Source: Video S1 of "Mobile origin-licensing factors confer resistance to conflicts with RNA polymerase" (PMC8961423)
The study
The authors rebuild origin licensing from purified budding yeast proteins (ORC, Cdc6, Cdt1-MCM) on single DNA molecules attached to a coverslip. They use TIRF microscopy to follow individual licensing factors, alone and when they meet a transcribing T7 RNA polymerase.

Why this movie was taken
It belongs to the first part, on MCM helicases alone, with no polymerase. MCM double hexamers (MCM DH, blue, fluorescent dye on Mcm6) were loaded in ATP onto DNA of about 21 kb containing the yeast origin ARS1, then washed and imaged in 0.5 M NaCl. The DNA was tethered at both ends and buffer flow was stopped, so that flow exerts no force. Only the MCM signal is shown; ORC is unlabelled and the DNA is not visible. Single panel, strongly enlarged, so camera pixels appear as squares. The printed clock runs from 0 to 50.40 s over 200 frames, about 0.25 s apart. No scale bar; DNA orientation in the frame is not stated.

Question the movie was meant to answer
How does a loaded MCM double hexamer behave on DNA over time in high salt without flow?

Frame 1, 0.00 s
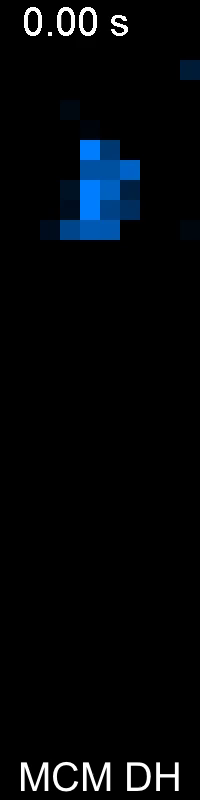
The Mcm2-7 double hexamer is the dormant form of the replicative helicase. In budding yeast, ORC and Cdc6 recruit Cdt1-bound MCM to an origin, and ATP-dependent loading leaves two MCM rings joined head to head around duplex DNA. From other work, this complex does not unwind DNA until DDK, CDK and further factors such as Cdc45 and GINS convert it into active helicases, and none of these is listed here. High salt normally strips off ORC, Cdc6 and incompletely loaded MCM, whereas closed rings stay on because they are topologically linked to the DNA.

The experiment asks whether such a ring stays where it was loaded, slides or comes off. With flow stopped, nothing pushes it in one direction, so any sliding should be a thermally driven random walk along the doubly tethered DNA.

At the start, Mcm6 dye reports one compact MCM focus, consistent with a salt-resistant double hexamer, while the rest of the field is essentially dark. The focus is a few pixels across and slightly elongated, which could reflect movement during the exposure, DNA fluctuation or photon noise. Brightness alone cannot show whether it holds one double hexamer or several. With DNA and ORC unseen, its distance from ARS1 is unknown, and a single frame cannot reveal mobility.

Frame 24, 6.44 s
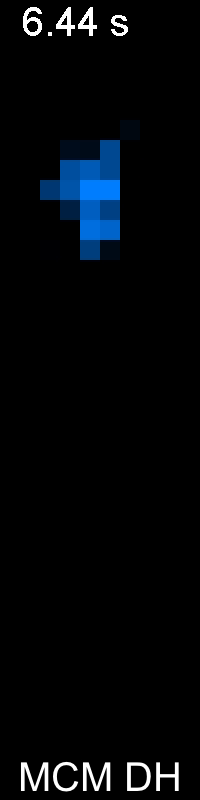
The MCM double hexamer stays on the DNA and makes no resolvable net move during these first 6.4 s in 0.5 M NaCl. The Mcm6 focus remains compact and wanders by no more than about a pixel, without a consistent direction. Its outline changes from one moment to the next, so the elongation noted at the start is probably photon noise and DNA jitter rather than a lasting arrangement of separate complexes.

Retention fits closed rings encircling the duplex, although a few seconds is a weak test of stability. The lack of visible travel does not mean the complex is fixed in place. One camera pixel probably spans several hundred base pairs of stretched DNA, so shorter slides would be hidden, and a slow random walk needs time to build up displacement. Mcm6 brightness flickers without a lasting step down, so there is no sign of dye bleaching or subunit loss.

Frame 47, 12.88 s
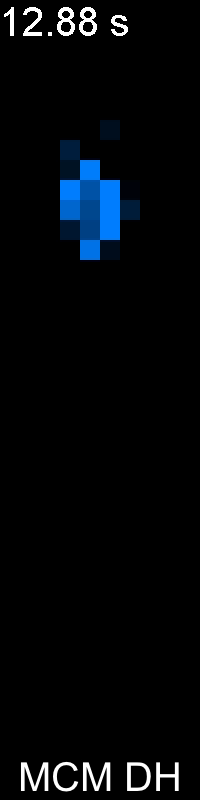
The MCM double hexamer remains on the DNA near where it was first seen, so almost 13 s in 0.5 M NaCl has caused neither release nor a resolvable slide. The Mcm6 focus shifts by less than about a pixel, no more than its frame-to-frame jitter. It briefly looks brighter and broader near 9.5 s but is compact again about a second later, so this gives no evidence for a second complex arriving or for hexamers separating.

In other work, loaded MCM double hexamers can slide passively along duplex DNA. If this one is sliding, its steps are too small, or too often reversed, to add up yet. That would fit a ring whose central channel still contacts the DNA closely enough to slow diffusion, though this is a guess. A complex stuck to the coverslip would look just as still, and only later directional or wandering displacement along the DNA could argue against that.

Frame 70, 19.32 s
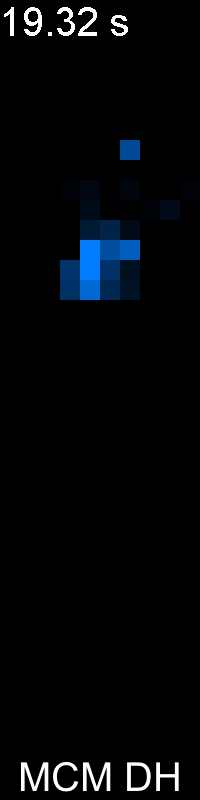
The MCM double hexamer has now moved along the DNA, its first displacement clearly beyond jitter. It held its place until at least 18.2 s. Within the next 1.1 s the Mcm6 focus shifted by about its own width, probably along the DNA and on the order of a kilobase. Almost all the signal relocated, so one hexamer is unlikely to have left an equally labelled partner behind, although a little faint light remains near the old site.

With no flow and no CMG-activating factors listed, the likeliest cause is thermal sliding of closed rings that still encircle the duplex. A long pause followed by a quick shift suggests that something local held the complex and then let go, perhaps a DNA contact weakened by salt or transient surface sticking. Permanent attachment to the coverslip is now unlikely, though a brief DNA fluctuation remains possible until the new position persists. The focus also looks dimmer, which could be motion blur, photon noise or dye loss.

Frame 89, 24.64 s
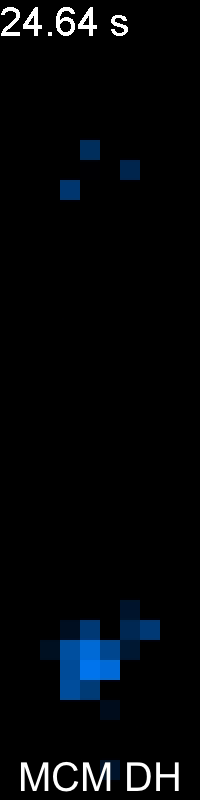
The MCM double hexamer first falls back almost to where it had been held, stays there until 20.4 s, and then slides a very long way along the DNA. Between 20.4 and 24.36 s it travels probably about ten kilobases, mostly one way and in uneven bursts; the largest, probably several kilobases in about a second, comes between 21.8 and 23.0 s. In the last 0.28 s it turns and steps back by probably about a kilobase.

The path stays in nearly a straight line, as expected for rings threaded on stretched duplex. The first shift at 19.3 s was itself largely undone and might have been a DNA fluctuation, but a run of this length cannot be. The Mcm6 focus thins out near 23.0 s but is compact and bright again by 23.8 s, favouring motion blur over dye or subunit loss.

Such a run can arise from thermal diffusion without helicase activation. Residual flow could bias it, but the retreat at the start and the turn at the end already speak against a steady push or a motor. The turn could be chance, a DNA contact or an approaching tether.

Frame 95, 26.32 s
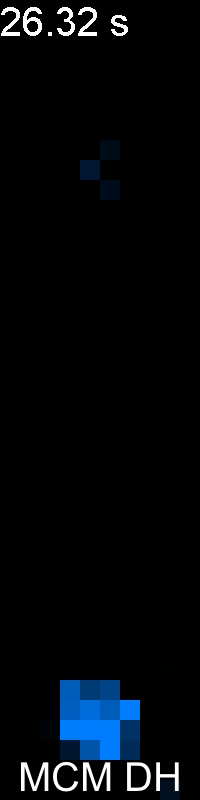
The MCM double hexamer now reverses along the DNA, which strengthens the case for thermal sliding. It paused within about a pixel of its last position until 25.2 s. It then backed up roughly three pixels by 25.8 s, and within the next 0.6 s ran forward again by five or six, ending about three pixels beyond where it started. Residual flow alone would not easily produce this back-and-forth, although slack in the DNA could add to the smaller shifts.

The pause at 24.6 s was therefore not a fixed barrier, since the complex later passed that point. The Mcm6 focus looks fragmented and dim at 26.0 s, during the fast forward move, but is bright and compact at 26.3 s, so motion blur is likelier than hexamer separation or dye loss. Closed rings probably remain around the duplex with no firm DNA contact holding them. Weak signal flickers far back along the path, too faint to assign to another MCM complex.

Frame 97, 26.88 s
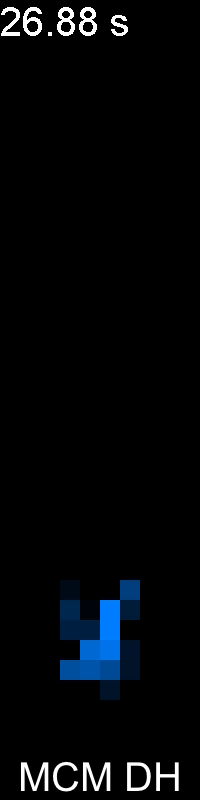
The MCM double hexamer has reversed again and is sliding back towards where it was first seen, as expected for a thermally driven random walk. It retreats only slightly in the first 0.28 s and about three times as far in the next, probably more than a kilobase in total, which returns it to near its earlier pause site. Repeated turns on this timescale argue further against a steady motor or constant residual flow, though DNA slack could still add to the smaller movements.

The turn could be pure chance, or the rings may have met an obstacle or the tethered DNA end, which closed rings should not easily pass. It lies close to where the complex turned at 24.36 s, which hints at a limit, but two turns cannot establish one. The Mcm6 focus is now stretched along the path and patchy, probably from movement during the exposure, so it does not show the two hexamers separating. The weak signal near the starting region is undetectable in this frame, but it has recurred at the same spot since the complex left, so a faint stationary source dipping below detection is likelier than background noise. Its identity is unknown.

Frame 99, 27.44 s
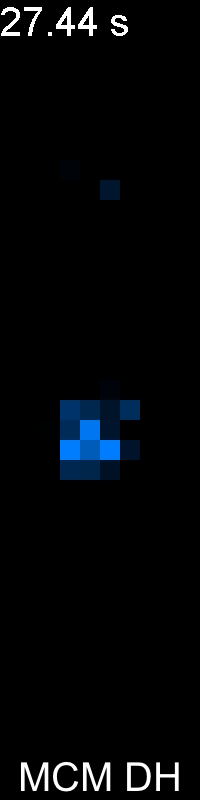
The MCM double hexamer keeps sliding back along the DNA and speeds up, covering probably several kilobases in 0.56 s. The Mcm6 focus moves about equally far in each 0.28 s step, leaving the old site dark. The intermediate position shows one complex travelling, rather than one leaving and another landing elsewhere. This return is at least as fast as the earlier outward burst, so the rings can move rapidly either way, as expected for thermal diffusion; two like-directed steps do not require a motor.

High salt probably screens contacts between the MCM channel and DNA, lowering the barrier to sliding while the closed rings prevent escape. The long initial hold therefore probably reflected a local restraint rather than slow intrinsic diffusion. The focus is patchy and dim midway but bright again at the end, favouring blur over dye loss. Weak signal reappears near the starting region in two successive frames, as expected of a faint stationary source there, though it remains too faint to call MCM.

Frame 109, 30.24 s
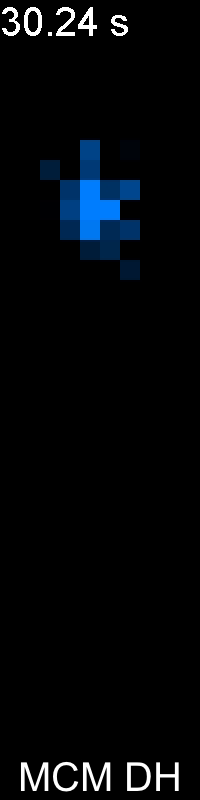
The MCM double hexamer keeps wandering and has now slid back to about where it started. It first hovered, edging back by 28.0 s and then outward by probably a kilobase or two at about 28.6 s. From 28.8 s it ran back probably six or more kilobases in 1.4 s. It had earlier passed through the site of this turn in both directions, so no tether end or fixed block is needed to explain it. Retracing the same path fits closed rings diffusing on the duplex without release.

The Mcm6 focus is dim and drawn out along the path at 29.4 s but bright and compact now, again favouring blur over hexamer separation.

Weak signal kept recurring near the starting region while the main complex was elsewhere, most clearly at 29.4 s. This supports a faint stationary source, perhaps a dim labelled MCM or surface-bound dye. The returning focus now overlaps that region, so the frames cannot show whether they interact.

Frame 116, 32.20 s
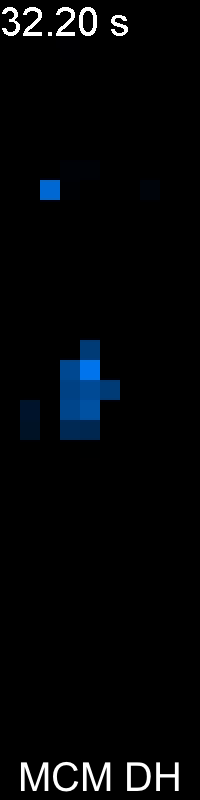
The MCM double hexamer slides outward again after less than half a second near its starting region, so it was not recaptured by whatever held it for the first 18 s. It stayed put until 30.5 s, crept out about four pixels by 31.4 s, seemed to fall back about two as its signal spread and broke up, then ran out about seven in the last 0.56 s. This uneven second excursion along the same path, about nine pixels net and probably several kilobases, fits closed rings diffusing on duplex DNA.

Weak signal stays near the starting region as the main complex departs, which modestly supports a separate dim source there. It may be a poorly labelled MCM or surface-bound dye, although the lone bright pixel at 32.2 s is too small to count as a complex. If it is a second MCM on this DNA, the two did not join stably. The travelling Mcm6 focus looks dimmer than at 30.5 s, perhaps from blur or loss of that overlap, so subunit loss cannot be inferred.

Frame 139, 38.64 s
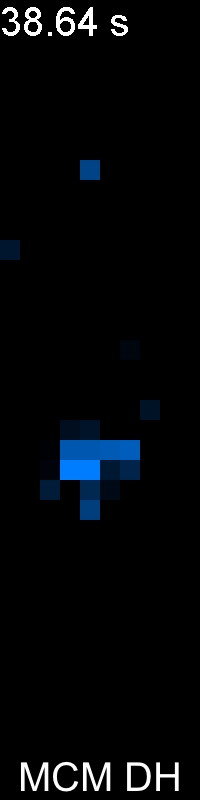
The MCM double hexamer keeps diffusing along the DNA, but this time it wanders back and forth within a shorter stretch. It slid outward by probably several kilobases by 34.4 s, most of this in the last second, then drifted back about half that distance by 36.4 s. It went out again by 37.8 s, then retreated quickly to 38.36 s, reaching close to its 32.2 s position, and has since rebounded by probably about a kilobase. All that travel leaves it only a kilobase or two beyond where it was at 32.2 s. This is typical of a random walk. It had previously slid beyond these turning points, so they need no fixed barrier.

The Mcm6 focus dims and breaks up at 33.3 s but is bright at 34.4 s, so the dimness at 32.2 s was probably not lasting subunit loss.

Weak signal reappears near the starting region, clustered at 34.4 and 35.3 s, and does not follow the travelling complex. This strengthens the case for a separate stationary source, perhaps a dim MCM or surface-bound dye.

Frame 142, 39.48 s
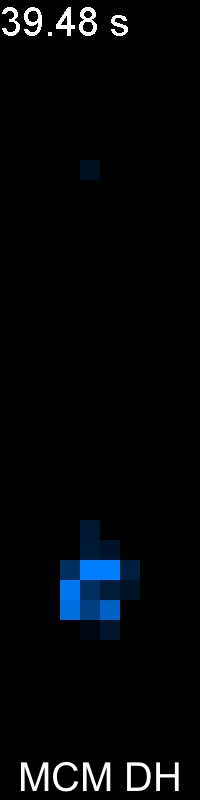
The MCM double hexamer breaks out of the short stretch where it had been wandering and slides outward again, about six pixels (probably a few kilobases). The Mcm6 focus covers some five pixels in the first 0.28 s, about one in the next, then stays put to within jitter. It ends slightly beyond its turning point at 34.4 s but within the range reached before 27 s. That turn therefore needed no fixed block, and the present halt does not suggest one either. A fast step followed by little net movement is what thermal diffusion of closed rings would give, although a brief DNA contact could also slow them.

The focus is dim and spread at 38.9 s but bright again once travel slows, favouring motion blur. Its separate bright patches change between the last two frames, so they are probably photon noise rather than parting hexamers.

Faint signal near the starting region does not follow the complex, consistent with a separate stationary source, but single pixels cannot identify it as MCM.

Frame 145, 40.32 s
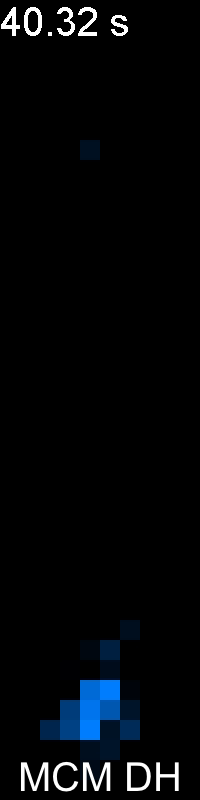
The MCM double hexamer pauses and then makes one of its fastest slides yet. It stays within about a pixel of its last position until 40.04 s, then moves roughly six pixels outward (probably a few kilobases) by 40.32 s. The halt was therefore temporary, as expected for closed rings diffusing on DNA; a brief contact that gave way would look the same. The complex is now near the far end of the range it reached around 26 s, so it is revisiting DNA rather than exploring new stretches. Whether a tether or the DNA end limits it there remains open.

The Mcm6 focus breaks into patches just before the jump, with some signal already on the outward side, perhaps the start of the move. It then reappears as one bright focus with a faint trail behind and nothing at the old site, so both hexamers probably moved together. Faint signal persists near the starting region but stays too weak to identify.

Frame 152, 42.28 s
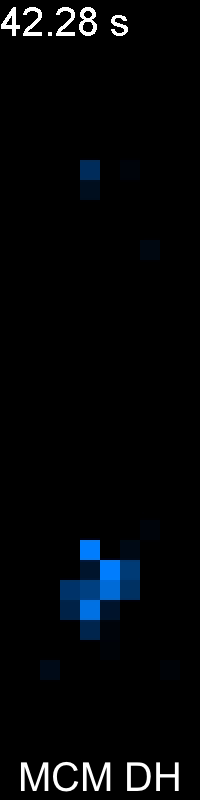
The MCM double hexamer hovers near the far end of its observed range for about 1.4 s, then slides back towards its starting region. It drifts back by probably about a kilobase to 41.16 s and out again to the same far position by 41.72 s. It then retreats about a kilobase by 42.00 s and about twice as far by 42.28 s, probably a few kilobases in total. The slow-then-fast return fits passive diffusion of closed rings around duplex DNA.

It had already turned close to this far position at 24.4 and 26.3 s, and now does so again without going further. Repeated turns at one place favour a boundary such as a tether or DNA end. A few turns could still be chance, and the DNA itself cannot be seen.

The Mcm6 focus is bright while hovering but broken into patches during the fast retreat, again fitting motion blur and photon noise better than hexamer separation. No focus remains at the outer site. Faint signal near the starting region recurs at 41.72 and 42.28 s, independently of the complex, but its identity is still unclear.

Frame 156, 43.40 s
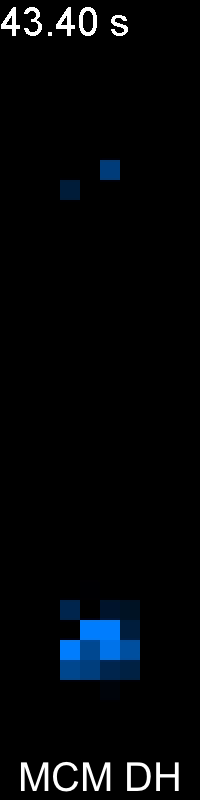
The MCM double hexamer turns round once more, so its retreat from the far end stalls and becomes another outward slide. It falls back by less than a pixel to 42.56 s, within jitter, then moves outward about three pixels by 42.84 s and creeps roughly one more by 43.40 s. The net gain is about three pixels, probably a kilobase or more, recovering around half of the ground just lost. It turned in DNA it had crossed many times, so chance reversal of freely diffusing closed rings explains this better than a block. The slowing comes short of its recent hovering site and so adds nothing to the case for a boundary there.

The Mcm6 focus is dim and drawn out along the path during the quick step but bright and compact again now, so neither dye loss nor hexamer separation is indicated.

Faint signal near the starting region recurs within a pixel or two while the complex moves elsewhere, again favouring a stationary source, perhaps a dim MCM or surface-bound dye.

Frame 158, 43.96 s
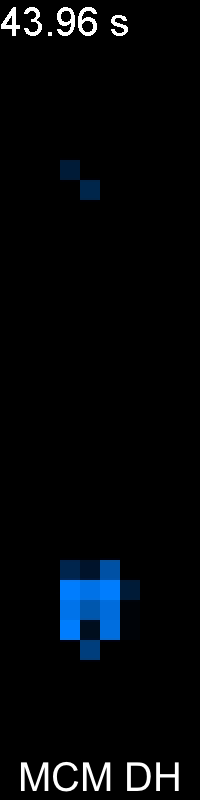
The MCM double hexamer has turned again and is edging back towards its starting region, by about two pixels (probably around a kilobase) in 0.56 s. The Mcm6 focus shifts by less than a pixel to 43.68 s, within jitter, and most of the retreat follows by 43.96 s. The outward slide therefore ended short of the far end, in DNA the complex had already crossed. Another small reversal there is what thermal diffusion of closed rings predicts, although DNA slack could account for part of so short a move.

The focus is dim and patchy at 43.68 s despite little net travel, then bright again after the larger step. My earlier link between dimming and motion blur was thus too general: photon noise, or rapid back-and-forth motion within one exposure, can also cause it. The recovery argues against lasting dye loss.

Faint signal stays near the starting region throughout, again independent of the complex and still unidentified.

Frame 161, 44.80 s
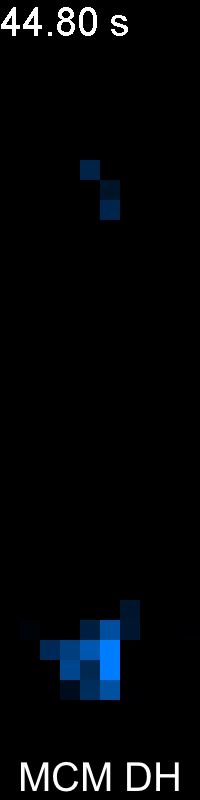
The MCM double hexamer completes its small retreat and then slides outward again, another reversal within DNA it has already crossed. The Mcm6 focus falls back about one pixel by 44.24 s, close to jitter, then moves outward three or four by 44.52 s and less than one more by 44.80 s. The net gain of about three pixels, probably a kilobase or more, leaves it still a little short of where it hovered around 41 s, so this slowing gives no new evidence for a boundary. Closed rings diffusing thermally remain the simplest explanation.

Faint signal trails behind the focus just after the quick step, probably from movement during the exposure. The focus is dimmer now although travel has slowed, but earlier dips recovered, so this does not yet indicate dye loss.

The faint signal near the starting region nearly vanishes at 44.24 s and then returns within a pixel or two, as expected from a weak stationary source flickering around the detection limit.

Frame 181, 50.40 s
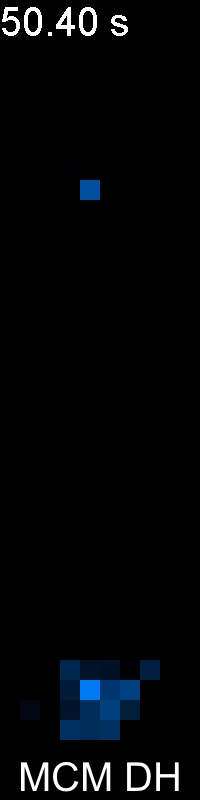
The MCM double hexamer keeps sliding both ways in the outer part of its range without leaving the DNA. It moves outward by probably about a kilobase by 45.64 s, back about twice as far by 46.76 s and slightly further by 47.60 s. It then runs out again to its far limit at 48.72 s, drifts back by probably more than a kilobase by 49.56 s and moves out once more, ending at 50.40 s about where it was at 45.64 s. It has now come up to the same far position several times and never passed it. For a freely diffusing ring that would be unlikely by chance, so a boundary such as a tether or DNA end is the better explanation, although the DNA is not visible.

The Mcm6 focus is scattered along the path at 47.60 s but strong and compact at 49.56 s, so the dimness at 44.80 s was not lasting dye loss. The renewed dimming at 50.40 s comes in a single frame and does not establish dye loss.

Over these 50 s in 0.5 M NaCl, this complex stayed on DNA, held for 18 s and then diffused over many kilobases. That fits closed rings topologically trapped around duplex but free to slide. The faint source near the starting region stays put and unidentified.

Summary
Loading by ORC, Cdc6 and Cdt1 leaves two MCM rings head to head around duplex DNA. From other work, they stay inactive until firing factors convert them into helicases. Here the Mcm6 dye reports one such complex in 0.5 M NaCl. It held its place until at least 18.2 s, made a small shift that was largely undone, then from 20.4 s ran probably about ten kilobases to a far turning point at 24.4 s. After reversing repeatedly at 24–27 s, it retraced its path to about its starting region by 30.2 s. It slid out again from 30.5 s, wandered mid-path until 38.6 s, reached the far end of its range by about 40.3 s, and moved back and forth in that outer part until about 52.4 s. Before the clock stops at 55.7 s it slid back to mid-path, out and back again. The signal became very weak at 54.0 and 55.7 s; earlier dim spells recovered, but the last cannot be tested. Pauses, rapid runs and repeated reversals along one line fit thermal sliding of closed rings trapped on duplex DNA but bound too weakly to stay in place.

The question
A loaded MCM complex can stay on DNA for more than 50 s in high salt without flow, yet be mobile, wandering in both directions over probably around ten kilobases. The movie answers this clearly for one complex, partly for MCM in general. The frames at 0.00 and 24.64 s show the long excursion; 30.24 s shows the return, 32.20 s the second departure, and 42.28 and 50.40 s the later travel. The reversals at 24–28 s best separate diffusion from steady drift or a motor. In other work at 0.5 M NaCl, some loaded MCMs stayed in place and others slid, one across a whole DNA tether (PMC9399094), whereas another study found salt-stable MCM only slowly mobile (PMC7998030). One trajectory cannot give typical lifetime, diffusion coefficient or mobile fraction. Mcm6 signal alone does not prove a double hexamer, since single loaded hexamers can also resist salt (PMC7998030).

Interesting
1. *Held, then mobile.* During the first 18 s the displacement did not grow with time, as for a fixed object; afterwards it grew like a random walk, and the complex was not lastingly recaptured when it returned at 30 s. A restraint, such as a DNA contact, residual ORC or surface sticking, may have been lost; residual flow pressing the rings against a block is another possibility. The switch is clear, its cause unknown. Tests: label ORC, mark ARS1, vary salt, record the flow and compare many hold times.

2. *A faint stationary source at the starting region.* It appears in about three-quarters of frames in which the complex is far away, but in only about 2% for neighbouring empty areas, and lies just beyond the site of the hold. I am confident it is real, but not that it is MCM: it might be a dim second MCM, which could even have been the restraint, or dye on the surface. Tests: stain the DNA, count bleaching steps and use two-colour MCM.

3. *Turns at the far end.* The complex approached the same far position around 24, 26, 40–42, 45, 49, 50 and 52 s and never passed it, although the view continues slightly beyond. A tether or DNA end might confine the rings. My confidence is moderate, because this is one trajectory and the DNA is unseen. Tests: mark the tethers, or cut the DNA and see whether rings slide off.

